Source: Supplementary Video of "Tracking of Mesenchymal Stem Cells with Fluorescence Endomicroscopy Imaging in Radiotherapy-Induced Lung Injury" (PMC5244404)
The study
The authors give fluorescently labelled rat bone marrow mesenchymal stem cells (MSCs) to control or irradiated female Sprague-Dawley rats, into the trachea or a vein, and image the lungs of the living, anaesthetised animals with a fibre-optic fluorescence endomicroscope.

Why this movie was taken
It is the sample recording for an irradiated rat with MSCs given through the trachea (200,000 cells in 0.2 mL). The right lung had received a single 18 Gy dose about 3 weeks earlier. MSCs were labelled in culture with the membrane dye DiD; grey level shows red-channel (660 nm) fluorescence. The probe was passed through a tracheotomy into the airways, most likely the right lung, immediately after injection. Single panel, round field. The probe moves during recording, and breathing and heartbeat also move the view; position in the lung is not tracked. Original acquisitions lasted 2 min; the frame interval and scale are not given, and many frames in the file are repeats.

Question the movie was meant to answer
Can individual delivered cells be seen in the lung of a living irradiated rat with this probe, and how many are in view at a time?

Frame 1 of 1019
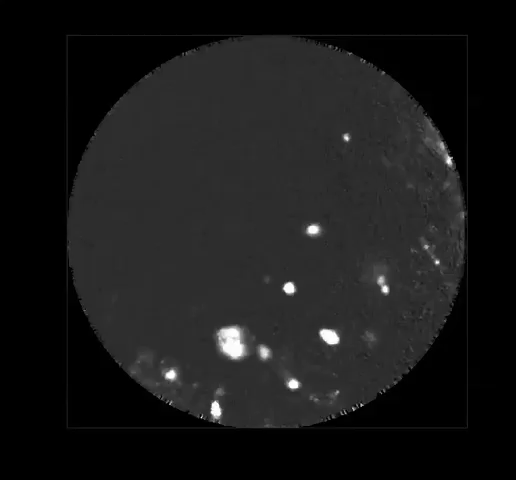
The system is an irradiated rat lung that has just received mesenchymal stem cells through the trachea. Airways normally branch down to thin-walled alveoli, where air and blood exchange gases. In other rodent work, a large single dose injures epithelium and capillary endothelium, and within weeks the lung can become leaky and inflamed. MSCs are delivered in the hope that their secreted factors will calm this inflammation and support repair. This recording asks only whether the cells have arrived and can be told apart, not whether they heal.

DiD sits in the lipid membranes of the MSCs, so the host tissue is almost dark and the delivered cells stand out. Roughly ten compact bright bodies are in view, mostly round or slightly oval, as expected of cells lifted from culture and not yet spread on a surface. They are unevenly scattered, leaving much of the field empty, probably because the injected fluid distributes them patchily. One much larger, lobed body is probably several MSCs clumped together, so it cannot be counted as one cell. Fainter spots could be cells out of focus, shed labelled membrane or dye debris; DiD alone cannot separate these, nor show that a cell is alive. One frame cannot tell whether the cells are attached or still floating.

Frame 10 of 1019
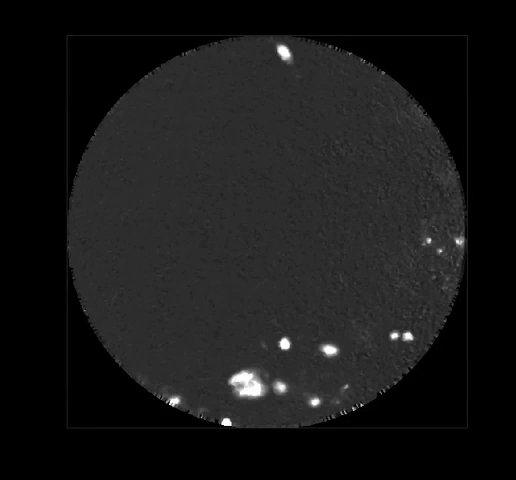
The delivered MSCs now separate by behaviour, which the first frame could not show. The large clump, its small neighbour and the round and oval cells stay together as they are carried away from mid-field, back, then away again. Their order holds, but the gaps between them shrink on each outward shift and reopen on the return, and the clump ends broader and flatter. Such shared, reversible deformation suggests these cells rest on or are held in one soft layer, probably airway or alveolar lining or a film of mucus, that breathing or probe pressure squeezes or tilts. It does not prove adhesion, and it is not crawling, which would move each cell separately.

Other bright bodies break that pattern: those in the upper field shift independently, fade or vanish, and an elongated one appears at the far edge. They are probably loose in the instilled fluid or at another depth. About a dozen bodies remain in view; such turnover reflects passage through the view, not gain or loss of MSCs in the lung.

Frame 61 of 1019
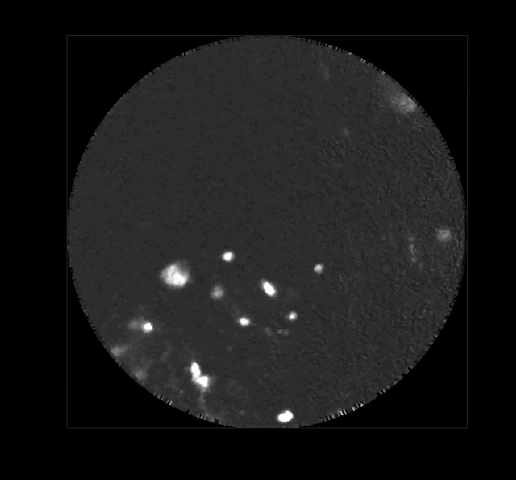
The lung carries one group of MSCs through a steady rhythm, and the group survives it. The clump and its neighbours swing toward the margin and back eight times, about once every six to eight frames; in one early swing nearly all of them leave view. Between swings the group creeps further into the field, keeping its order. Such regularity points to breathing more than to a wandering probe, although the unknown frame interval leaves heartbeat possible. It also strengthens the case for a shared support, though thick mucus could hold the cells as well as tissue. The clump regains a compact, rounded outline, so its earlier flattening was reversible. Its dim neighbour nearly disappears and then recovers, as expected of a cell moving through the focal depth rather than dying or losing dye.

A bright body in the upper field instead crosses to one side, lingers there, drops out and reappears several times before it is gone, probably a loose cell in fluid or in another layer. A two-lobed body glimpsed earlier at the lower edge, probably two touching MSCs, returns with the group. About ten compact bodies are now distinct, with hazier signal nearby that could be deeper cells or shed dye.

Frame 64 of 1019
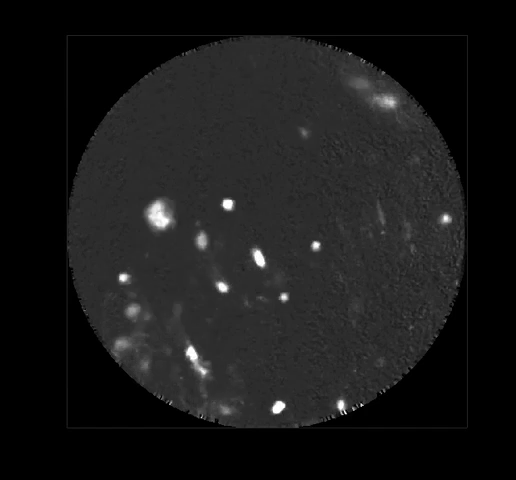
The lung surface or mucus carrying the MSCs shifts further inward and appears to stretch. The clump and its near neighbours travel several times farther than the two-lobed body and the cell at the lower edge, so gaps across the group widen while its order holds. This fits the earlier squeeze and reopening of a soft layer under breathing or probe pressure. The dim cell and the oval one also lengthen along the travel, but movement during the scan can draw cells out, so this is not evidence of spreading.

One layer no longer explains everything. The bright cell beside a hazy body slides across it and then separates, while the haze barely follows, so the two probably lie at different depths. The lower lobe of the pair fades, probably tilting out of focus, while the cell at the far side sharpens. Another cell enters at the lower edge, giving about a dozen distinct bodies, with the clump and the pair counted once each.

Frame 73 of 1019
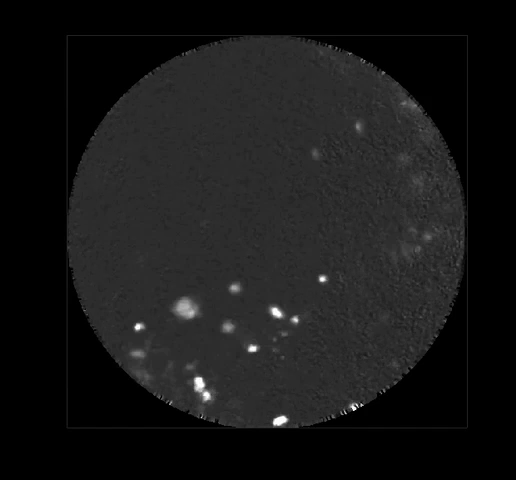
The tissue or mucus layer carrying the MSCs slides back toward the field's edge, reversing its inward stretch. It dips part way, recovers somewhat, pauses, then makes a larger, faster shift. The clump travels farthest, its near neighbours almost as far, the pair about a third as far and the lowest cell hardly at all, so the group packs together in the same order. This again fits a soft layer held more firmly on one side, deformed by breathing or the probe.

The clump and the round cell beside it dim on both outward shifts and partly brighten between, so that part of the layer probably also moves out of focus; dye loss would not reverse. The dim cell switches between oval and round, supporting scan distortion over spreading. The pair's smeared lower lobe sharpens into a compact body, strengthening the reading of two touching MSCs. The far-side cell leaves view, and about ten distinct bodies remain, counted as before, with fainter specks that could be debris.

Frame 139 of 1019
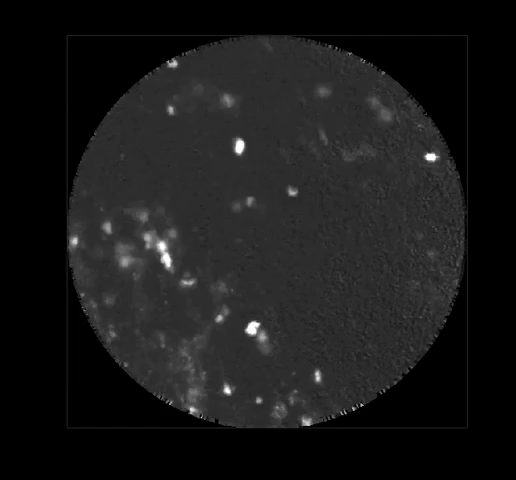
The lung keeps swinging the MSCs about once every six frames while lung and probe slide past each other toward a more densely seeded patch; more MSCs are not arriving by themselves. The clump goes out and comes back at least eight times. The largest swings carry it over a third of the way across the field, about three times as far as the pair and five times as far as the lowest cell, and the last ones are much smaller. This rhythm, probably breathing, makes the clump, its neighbours and the pair pack together and spread apart in each cycle. The interval then ends with a sustained shift that carries the clump out across the far edge. The pair and lowest cell, which swung little before, now move substantially, so the firmly held side I proposed was probably partly a matter of probe position, though unequal travel still indicates a deforming support.

The pair's two bodies draw apart and close again, which supports two neighbouring MSCs but weakens my reading that they touch. Around them come many blurred bodies and a ragged haze, probably deeper cells mixed with shed dye or debris caught in mucus or against tissue. Roughly twenty bodies are now distinguishable, but only about a dozen are crisp, so individual cells are countable outside this crowded patch and uncertain within it.

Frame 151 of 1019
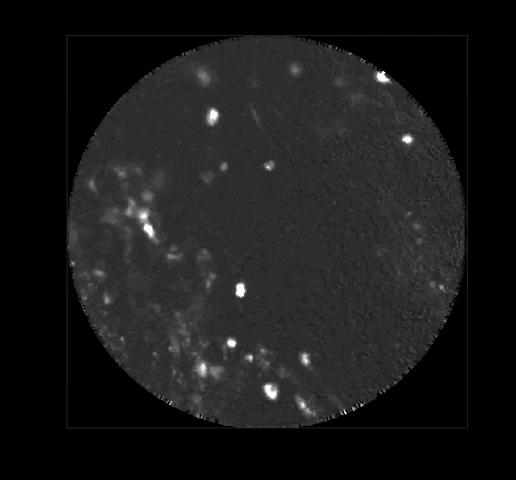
The lung carries the MSCs through two more swings, out and back and six frames apart, while the view slips steadily to one side. The first swing is the larger. At its peak the crowded patch travels about one and a half times as far as the oval cell above it and about two and a half times as far as a small cell near the lower edge, whereas the bright isolated cell below it moves almost as far as the patch; then all return in the same order. Breathing probably drives this by deforming a soft support, as the repeated spacing suggests, though heartbeat could do so. The remaining displacement is more even, suggesting sliding between probe and lung.

The patch's haze shifts and recovers with its brighter MSCs, so shed dye or debris is probably held in the same tissue or mucus, not floating free. One bright body's dim companion appears on different sides before becoming indistinct, suggesting another depth or a loose attachment.

Sliding brings in a bright cell at the lower edge and another at the upper margin as others leave, so about a dozen crisp bodies remain countable.

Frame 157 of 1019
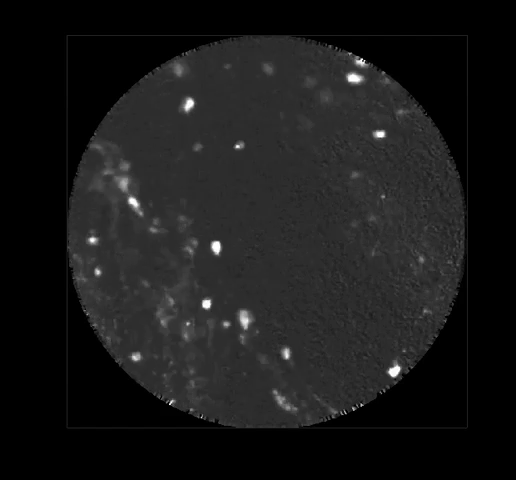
The lung and probe first swing the MSCs outward, then carry them back past their starting places while the supporting layer shortens. The isolated cell ends having moved more than the crowded patch, reversing their earlier ranking, so neither region stays consistently more mobile. Gaps from the upper oval cell to the isolated cell and patch narrow, which fits a soft tissue or mucus layer squeezed by breathing or the probe rather than cells crawling.

Depth also changes. The small round cell below the isolated one fades on the outward swing and brightens on return, as a focus shift would produce. In the last step, the large lower cell either passes its speckled neighbour, suggesting a looser hold, or defocuses as another MSC sharpens there; its identity is now uncertain.

Other cells appear at the left and lower margins, raising the count to about fourteen compact bodies. They probably entered the view or focus; the movie shows no local cell gain.

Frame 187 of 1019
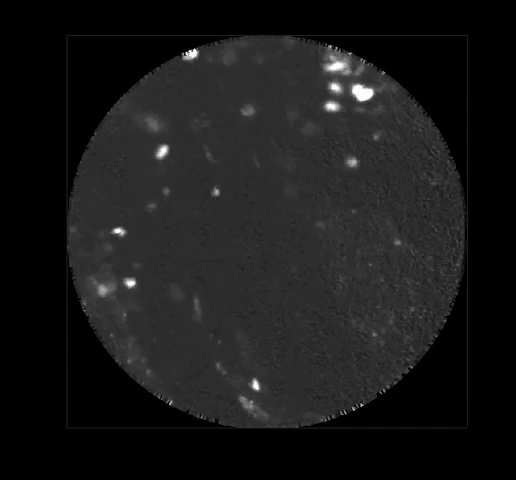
The lung keeps swinging and sliding beneath the probe, exchanging the crowded patch for a new cluster of MSCs. The cells swing toward the lower margin five times, about once every six frames, and come back each time, so the exchange builds up from the small differences between one cycle and the next. In the last of these swings the isolated cell travels nearly twice as far as the elongated cell in the patch and about five times as far as the new cluster at the opposite margin. The isolated cell and its round neighbour draw together and separate again, as a soft support strained by each breath would allow. The isolated pair ends much closer to the upper oval cell, extending the shortening already noted.

The large lower cell fades into haze, which favours defocus over my alternative of a looser hold, although its identity stays uncertain. The incoming lobed body is probably another clump, or the original one returning; its three compact neighbours are separately countable. About a dozen compact bodies remain, with the clump counted once.

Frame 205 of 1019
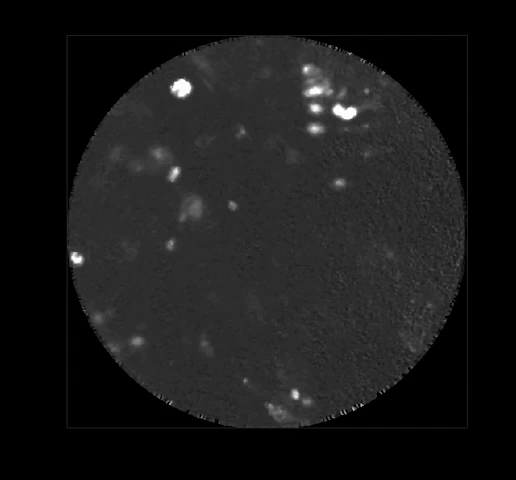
The lung keeps its six-frame swing but strains unevenly within it, and now brings the newly arrived MSC cluster well into view. Three outward swings occur. In the first, cells near the lower left margin sweep about a quarter of the way across the field while the cluster barely moves, and the second is similar but smaller; both reverse. The cluster then advances inward, and in the third swing it is the cluster that retreats to the margin, farther than those cells travel, before coming back. Neither region is therefore the fixed one, which favours a soft shared support whose strain shifts as the probe contact changes. The cluster keeps its order, while the gap from the oval cell to the single cell below the cluster narrows.

The lobed clump now resolves into two broad lobes, probably at least two touching MSCs. A large round body also enters fully; it could be a tight aggregate or one very bright, saturated cell. Lower left cells dim as the cluster sharpens, as a tilt in focus would produce. A hazy body emerges beside the small round cell, probably deeper or loosely held material. About a dozen compact bodies remain countable, but identities among the lower left cells are uncertain after the swings.

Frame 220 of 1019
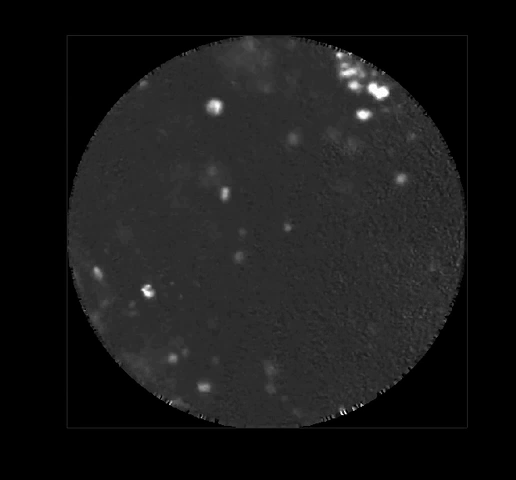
The lung now rocks the MSCs back and forth in a repeated cycle, probably breathing, although the unknown frame interval leaves heartbeat or probe movement possible. Three outward swings are separated by two returns. Each outward swing turns the whole arrangement: the clump moves up toward the margin while the notched bright cell on the opposite side moves down and inward, and lines between cells rotate together by roughly 10 to 20 degrees. Some of the unequal travel I earlier called strain may therefore have been rotation. Strain remains, because the cell below the clump draws away from it, and because the clump returns almost fully while the notched cell creeps inward each cycle.

Depth follows the same cycle. The large round body dims, showing uneven internal brightness, then saturates again on each return; this is focus change, and still cannot separate one cell from a tight aggregate. The haze beside the small round cell gives way to a compact spot and partly returns. About a dozen bodies remain countable.

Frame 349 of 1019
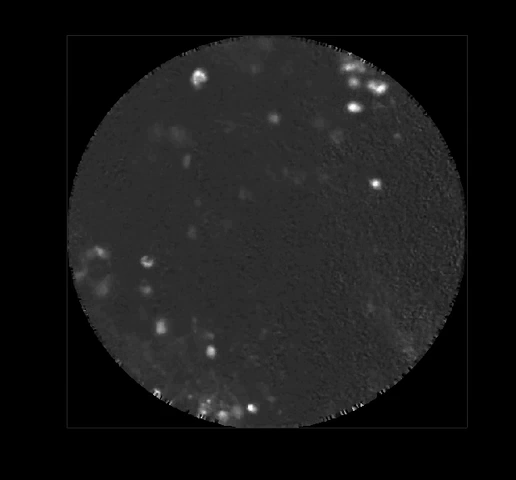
The lung goes on cycling the MSC-bearing layer about once every six frames, squeezing it toward the clump and letting it open again. On each outward swing the gap from the clump to the single cell well below it is widest, and on the return it is about a quarter to a third smaller, so this is repeated breathing strain and not one slow squeeze; heartbeat cannot be ruled out. The clump stays near the margin while the oval and notched cells travel farther. The clump and its nearest neighbour keep almost the same spacing, so strain is probably gentle locally and accumulates across the soft support. Rotation recurs but cannot explain that shortening. Late in the interval the gap stays wide through the whole cycle, so the resting shape has also changed, probably with probe contact.

The large round body slips past the margin and returns bright in step with several cycles; it and the notched cell end as crescents around darker centres. This could be DiD-rich membrane around an unlabelled nucleus, weakly favouring one large cell over an aggregate. Labelled material at the left margin outlines a dark space, possibly an alveolus or bubble, while a speckled patch enters below. Roughly fifteen bodies are countable, fewer crisply.

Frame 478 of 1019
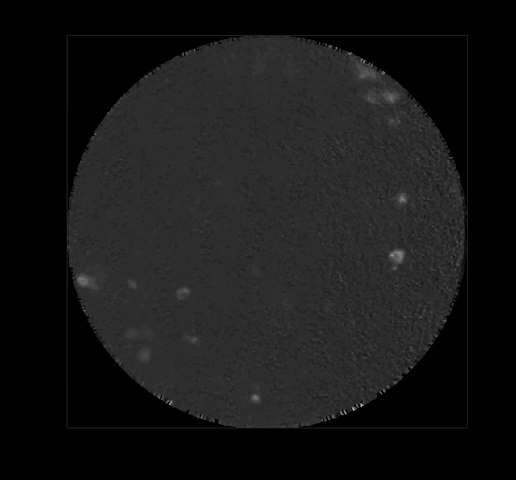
One large, round MSC or tight aggregate breaks loose and crosses the field in two leaps while the rest of the layer only swings. It has sat near the upper margin for many cycles; then, within a small part of one cycle, it is gone from there and a matching body lies mid-field, almost half a field away. It stays there for about three cycles, then leaps again, nearly a third of the field, to the side of the single cell below the clump, and swings with that cell afterwards, though the spacing between them changes. Sudden moves between pauses fit a body dislodged and carried in fluid or thin mucus, then caught again; crawling is far too slow. A lookalike cannot be excluded, but no duplicate is seen.

Twice, a deeper inward swing brings the clump well into view and sharpens its lobes into adjacent bodies, which supports at least two MSCs, with two very bright cells behind it. The layer then dims abruptly and once almost vanishes, while a saturated body near the opposite margin stays bright, so lost focus or contact fits better than dye loss. The dark space at the left margin kept its outline through many cycles before leaving view, which favours an air space or fold over a passing bubble. About ten bodies remain, few crisp.

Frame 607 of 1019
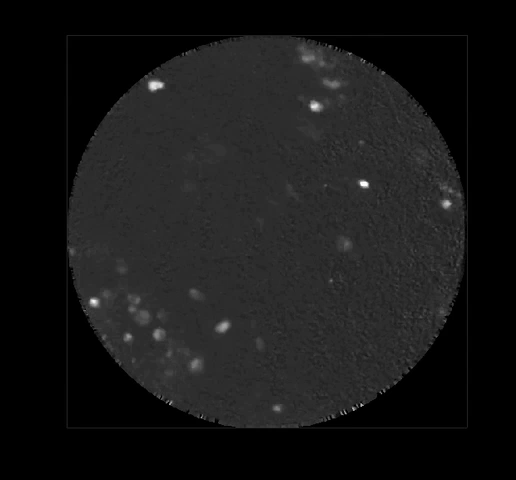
One very bright MSC or small aggregate with a dark interior tumbles loose over the held layer and is then partly caught. It appears in the upper field, at the centre, near one edge and then the other within a few frames, and once smears into a streak about a quarter of the field long, so it is moving faster than the scan can freeze. Only fluid could carry a body that way. It then stays beside the clump and the single cell for about six cycles, swinging with them but nearly twice as far as the single cell, as a loosely tethered or trapped body would. A similar body at the far upper margin at the end could be the same one.

The clump and the cells below it dim on each outward swing and sharpen on each return, so their fading follows the breathing rhythm and is focus or contact, not dye loss. Their order stays intact. The large round body is less settled than I suggested: it closes in on the single cell, passes to its other side and moves away again as a dimmer, lobed body. It can be followed throughout, so it is loosely held and not swapped.

On returns, a group of MSCs comes into view at the lower left, where dim cells between bright ones suggest several depths. About twenty bodies are now distinguishable, roughly a dozen crisply.

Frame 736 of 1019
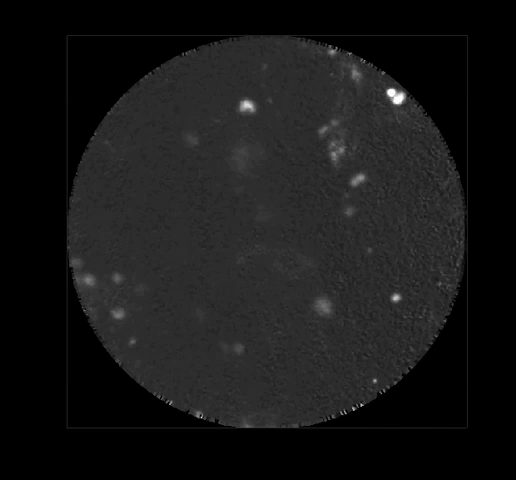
The lung first keeps swinging the MSCs, with the clump's patch dimming on each outward phase, and then comes almost to rest beneath the probe. Late on, one jump shifts the whole arrangement by about an eighth of the field; for the next thirty frames the cells hardly change position. The probe has probably been pushed to firmer contact, because the breathing swing shrinks without vanishing: hazy material near the notched body fades and returns about every six frames while its neighbours stay visible. That haze is therefore probably moving through the focal depth, not being washed away, and lies deeper or in thin fluid carrying shed dye.

As focus improves, the clump resolves into roughly half a dozen bodies beside a brighter one, so my two-lobed reading probably undercounted its MSCs. After the jump a speckled aggregate and a two-lobed body occupy this region; since they, the single cell and a diffuse mid-field body moved by similar amounts, they are probably the same patch. Very bright touching bodies recur behind it in the same position, which favours a retained group, and sharpen into one small round body and a larger, lobed one. Another saturated body sits beside the single cell for only a few frames, probably loose. About fifteen bodies are distinguishable, perhaps eight crisply, so delivered cells remain countable only between aggregates.

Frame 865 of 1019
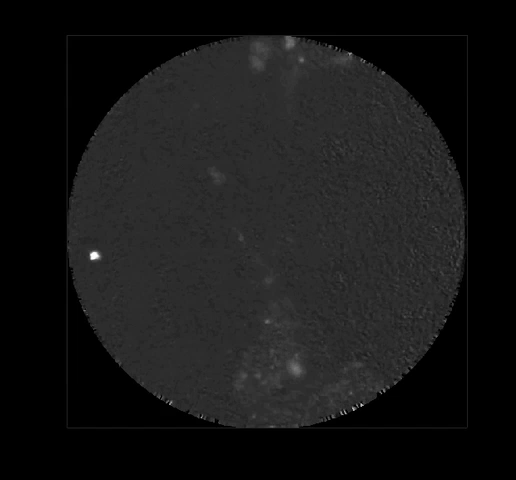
The lung and probe twice lose the seeded layer completely, and while the layer is away loose MSCs tumble past in front of the probe. The field goes blank for a few frames, then the touching pair, the lobed aggregate beside it and a small spot below come back in the same arrangement and stay for about seventy frames, dimming and recovering with the rhythm. Those MSCs are thus probably still held together, and lost contact explains the blanks better than dye loss or cell death. The pair turns from oblique to nearly upright, consistent with the layer's rotation. Then the view blanks again at one stroke.

What follows is different. Saturated bodies appear far apart from frame to frame, some drawn into long streaks or doubled outlines because they move during the scan, while a patch of speckled haze drifts at the far side. Two bright bodies share the field in several frames, so at least two MSCs or aggregates are loose, probably in fluid between probe and lung as contact was lost. Part of the layer returns faintly at the end, with speckled haze, probably shed dye, debris or deeper cells. Only one body is now crisp, with perhaps half a dozen fainter ones, so a low count reflects viewing conditions as well as cell delivery.

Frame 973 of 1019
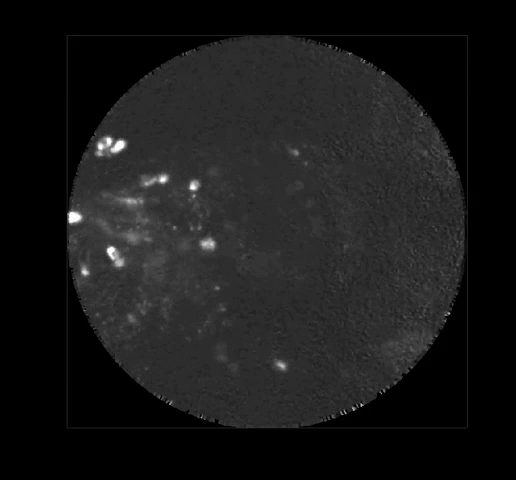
The lung and probe move from a dim, poorly resolved view to a patch where individual MSCs stand out again. The saturated body near the margin disappears while the faint oval cell in the upper field barely shifts, which again favours loose material close to the probe. The view then blanks for several frames and returns, so contact is still unsteady. The slow rhythm goes on: with each swing, a rounded outline of labelled specks comes in from the lower left margin and withdraws. After a larger shift, a curved band around a dark space holds its shape for more than ten frames and moves with the cells on it, so it is probably a fixed feature, such as a lining fold or the edge of an air space, coated with label.

The bright patch is not wholly new. Blurred bodies already lie at the left margin beside the band, and as the view slides they move in and sharpen, so sliding and focus fit better than new cells arriving.

One aggregate resolves into about four lobes, probably several touching MSCs. Nearby streaks lengthen in similar directions while adjacent cells stay compact, suggesting dye-bearing mucus or membrane strands rather than spread cells, though movement at another depth is possible. About nine bright bodies are countable, aggregates counted once, confirming that the low count before reflected viewing conditions.

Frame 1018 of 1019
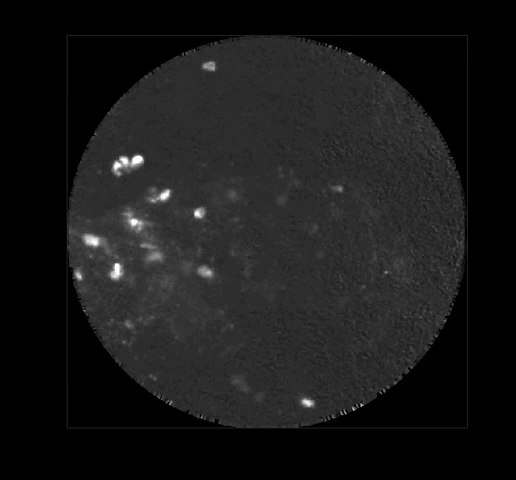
The lung's rhythmic swing is no longer visible, and lung and probe settle into a slow one-way drift in which most MSCs stay traceable. The probe may be wedged firmly enough to move with the tissue, or breathing may have paused or become shallow; the movie cannot tell. Their shared support still strains: cells toward the far side travel several times farther than those near the lower left margin, and the round cell's gap to the faint far-side one widens by about a third. Without a return swing, relaxing tissue or creeping probe contact fits better than a breath.

The four-lobed aggregate opens into a curved chain and the touching pair turns upright, but neither disperses, as expected of stuck or jointly held cells. The main streak condenses into a bright body, so my strand reading was too strong: part of it was probably an MSC seen out of focus or smeared. Another cell appears abruptly near the upper margin, then barely moves, perhaps drifting in or coming into focus.

About twelve bodies are countable, aggregates counted once. Delivered cells are therefore individually visible, but survival, attachment and repair remain untested.

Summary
MSCs instilled into the trachea spread patchily over the airway or alveolar surface, or in its fluid and mucus; their membrane dye, DiD, makes them stand out from nearly dark host lung. Through most of the movie held cells swing out and back together about once every six to seven frames, packing together, reopening and rotating slightly in fixed order. If the file spans the usual 2 min, that is roughly 75 to 85 cycles a minute, plausible for breathing in an anaesthetised rat, though heartbeat sampled too slowly could look alike. On top of this, sliding brought in a crowded patch by frame 139 and a new cluster by frames 187–205. Loose bodies broke the pattern: one large body crossed the field in two leaps (frames 359–379), a ring-like one tumbled about and was then partly caught (529–603), and several streaked past while the layer was out of view (837–863). The signal vanished and returned around frames 751–755, 831–835 and 891–897, so lost contact or focus is likelier than dye loss. The swing was weak after frame 713 and absent after about 965, leaving a slow drift with about twelve bodies in view. No crawling, spreading or repair was shown.

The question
The movie answers clearly that DiD-labelled bodies of cell-like size and shape can be seen one by one in the irradiated lung, and partly how many are in view. Frames 1, 73 and 1018 show it best, with about ten to twelve compact bodies. The usual count was 10–15, rising to about twenty around frames 139 and 607, where only about a dozen were crisp, falling to one crisp body with perhaps six fainter ones at frame 865, and to none when contact was lost. Because focus changes within every cycle, a count from one frame depends on its phase. Aggregates counted once hide several cells. The label cannot prove each body is a living MSC, and the totals do not measure retention across the lung.

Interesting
First, some MSCs stayed clumped through many cycles of deformation; the final four-lobed aggregate opened into a curved chain without dispersing (frames 973–1018). They may adhere to each other or be caught in mucus or protein-rich exudate. I am fairly confident of the clumping, not its cause. Compare single-cell and clumped doses, with and without a mucus-loosening agent, then stain sections for mucin and fibrin.

Second, MSCs form held and loose populations, most clearly in frames 359–379, 549–603 and 837–863, where some bodies jump or smear within a scan while others keep their order. Loose cells might be cleared or carried deeper. I am fairly confident that loose bodies exist, less so of individual identities across jumps. Repeat at known frame rate with ventilation-gated imaging and a probe held still, then lavage to count removable cells.

Third, dark-centred bodies (frames 349–607) and haze that moved with cells could be membrane label around nuclei, shed dye, or debris taken up by macrophages. Confidence is low. Use MSCs carrying a genetic reporter plus DiD, with viability and macrophage markers, and a dye-only control.

